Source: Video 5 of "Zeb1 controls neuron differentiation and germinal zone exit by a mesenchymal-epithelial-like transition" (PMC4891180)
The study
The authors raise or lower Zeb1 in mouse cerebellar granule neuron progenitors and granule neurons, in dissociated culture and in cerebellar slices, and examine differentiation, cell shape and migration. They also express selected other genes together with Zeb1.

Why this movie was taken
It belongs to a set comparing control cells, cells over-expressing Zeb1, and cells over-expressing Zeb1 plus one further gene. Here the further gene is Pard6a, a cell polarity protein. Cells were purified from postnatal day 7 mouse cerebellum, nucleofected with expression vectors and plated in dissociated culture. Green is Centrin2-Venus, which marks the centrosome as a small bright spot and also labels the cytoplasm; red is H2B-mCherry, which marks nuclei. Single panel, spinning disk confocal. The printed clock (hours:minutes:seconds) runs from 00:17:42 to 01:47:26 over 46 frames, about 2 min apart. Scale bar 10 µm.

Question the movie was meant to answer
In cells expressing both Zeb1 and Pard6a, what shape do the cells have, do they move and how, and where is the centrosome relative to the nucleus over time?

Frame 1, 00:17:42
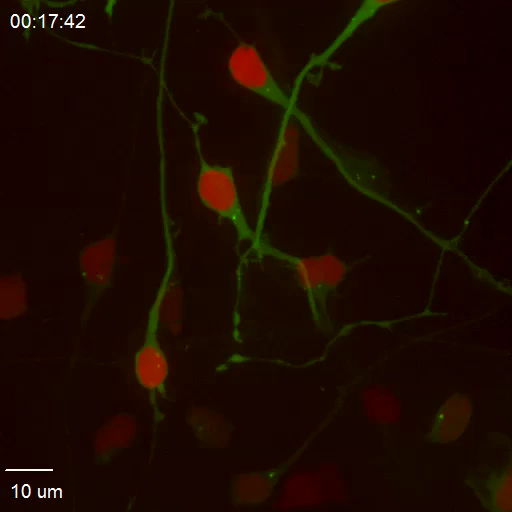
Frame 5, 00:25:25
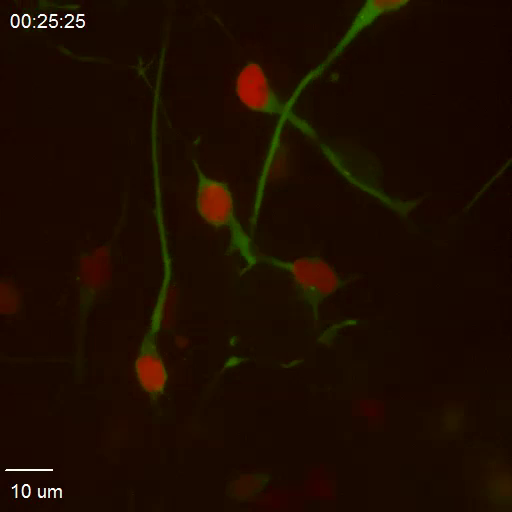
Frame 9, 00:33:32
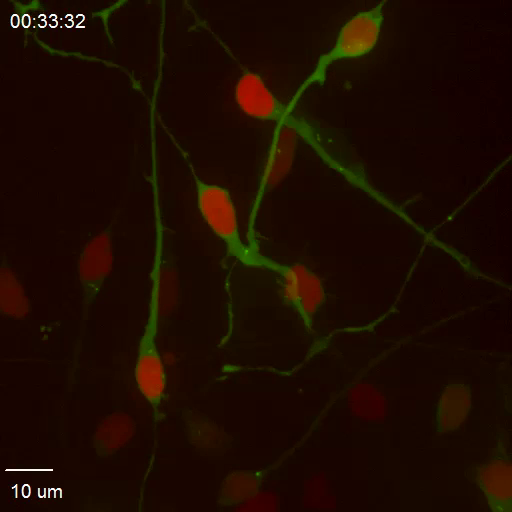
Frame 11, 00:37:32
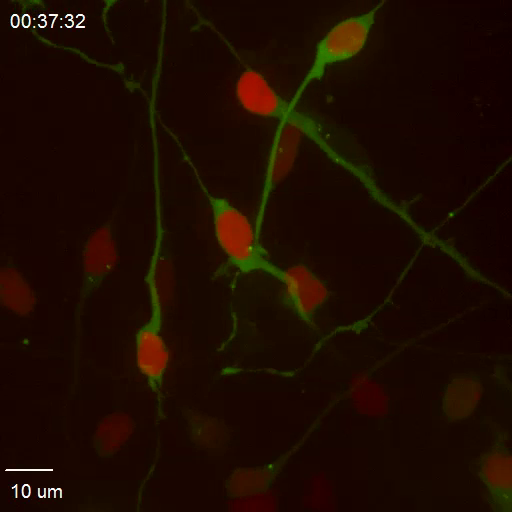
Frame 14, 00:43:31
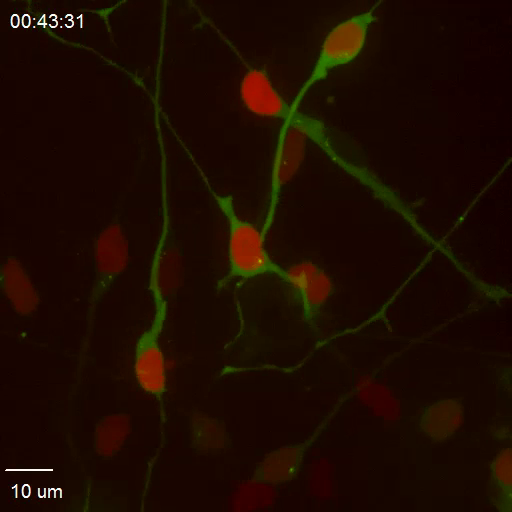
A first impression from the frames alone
Two nuclei stall at crossings with the same neighbouring process. Seen: the process of the upper-right neuron crosses the upper neuron's thick process and ends at the central neuron's leading neck. The central nucleus advances until about frame 14, when it lies against this process, then stalls for over an hour. The upper nucleus creeps forward until its front meets the process, becomes angular with the process lying across it, and later retreats. Inference: a crossing neurite may be a mechanical or adhesive barrier to the bulky nucleus but not to the slender centrosome-bearing process. That would explain the failed steps without a polarity defect. The notes propose a narrow neck but do not link the two stalls to one shared object.

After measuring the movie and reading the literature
Crossing neighbour fibre probably does not block nuclei
Of two young nerve cells that seemed to be stopped by a neighbour's fibre, one nucleus slid partly past it and only the other stayed beside it, while cells in other movies waited and then passed similar crossings, so a physical barrier is possible for one cell but not shown.

The proposal was that one neighbour's fibre stops two nuclei but lets their thin processes through. The tests it needs first: contact in depth, cutting the fibre, and a blinded count of stalls at and away from crossings. None could be run here.

What is seen. The stall as described holds for 1 of 2 nuclei. The central nucleus advances at frames 9-14, ends beside the place where the fibre lands, and gains no more ground for an hour. Its centrosome spot, followed by eye through a junction of two processes, goes on to about 22 µm from the nucleus. The upper nucleus did not stop at first contact in the image: it went on until 31% of its area lay beyond the fibre at frames 31 and 35, then withdrew. These are relative measures, so unsettled drift does not make them.

Cells elsewhere. Both nuclei I could score in other movies passed: one in Video 6, whose front moved about 20 µm in about 6 min, and one in control Video 3. One cell in this movie failed to advance without a bright fibre right in front. In Video 7, one nucleus stayed almost still while a spot ran up to 32 µm ahead, so a large separation is not special to this crossing; other processes are near that cell.

What goes against my reading. Both passing nuclei waited before they passed, as they would at a weak barrier. The upper nucleus did retreat. A dim nucleus that crossed the same fibre's line both ways seemed a strong counterexample, but in off-focus frames it fades while the fibre beside it does not, so it probably lies at another depth. The same check shows the fibre fading beside the upper and central nuclei while those nuclei persist, which suggests a height difference but is biased by the fibre's thinness.

Conclusion. Ordinary pauses and failed steps in a crowded culture fit best, at about 60%; the cause is inferred. For the central cell alone, adhesion or blocking at the landing site remains possible, as do a bend, a tight neck, overlying cells, or a new leading branch. I claim nothing beyond these few hand-picked cells.

Figures 5, 6 and 7 of the source paper do not plot this movie, and the passages read do not mention crossings. Pauses in granule neurons are established, and the nearest opened paper shows nuclei of other cell types sliding past slender obstacles. What is left as new is one unexplained stall.

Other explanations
1. The neurite blocks or adheres to both nuclei: about 8%. Seen: site coincidence. Against: 1 of 2 nuclei overlaps the neurite by 31%, and the neurite fades where the nuclei do not.

2. Same, central cell only: about 20%. For: it stays 1.4-3.4 µm away by the disc estimate, touching in projection. Untested: contact.

3. Bend, narrow neck or the two dim nuclei on the central cell's process (frames 24-46): about 35% for the central cell; overlaps with the best explanation.

4. Change of leading branch: new branches at lower left from about frame 20: about 30%, owner uncertain; overlaps with the best explanation.

5. Drift or shared tension adds to the late backward movement of three nuclei, but does not explain the change relative to the neurite.

6. The travelling centrosome belongs to the upper-right neuron: about 20%.

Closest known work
Nearest: PMC9376816, opened at passages. Nuclei of fibroblasts, epithelial and cancer cells slide past slender posts and collagen fibres, which do not impede their path. Same question; differs in cell type (no neurons) and obstacle. Left as new here: only one neuron's stall beside a neighbour's neurite, cause untested.

PMC5483635, opened at passages: granule cell pauses are well established, 30-220 min in the Purkinje cell layer; in tissue, not at neurite crossings.

PMC7490296, opened at passages: the swollen cell body must move against mechanical barriers; no neurite crossing in the passages read.

PMC4289176, opened at passages: organelles move in stationary granule neurons; adhesions at soma and leading-process base.

PMC5331215, opened at passages: two-stroke nucleokinesis; no hit for obstacle, stall or nuclear deformation.

Openings only: PMC2440755, PMC5847171, PMC2766073 (saltatory steps, controlled pausing, chain migration).

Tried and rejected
Dim nucleus as a counterexample: downgraded after the depth check.
Depth check as proof of no contact: rejected, because a thin neurite fades faster than a thick nucleus, and frame 5, taken before overlap, shows neurite and upper nucleus both kept (rows 85-115 at 0.80-0.96, nucleus 1.02).
Block-correlation drift: disagrees with whole-field result.
A check central gap: path stopped short; redone in a check, whose first two frames are path errors.
Video 6 tracking merged two nuclei; redone.
Shape as proof of contact: the lower-left nucleus also becomes angular without a bright crossing.
Video 7 scale bar not detected; same 512 px format, so 47 px assumed.

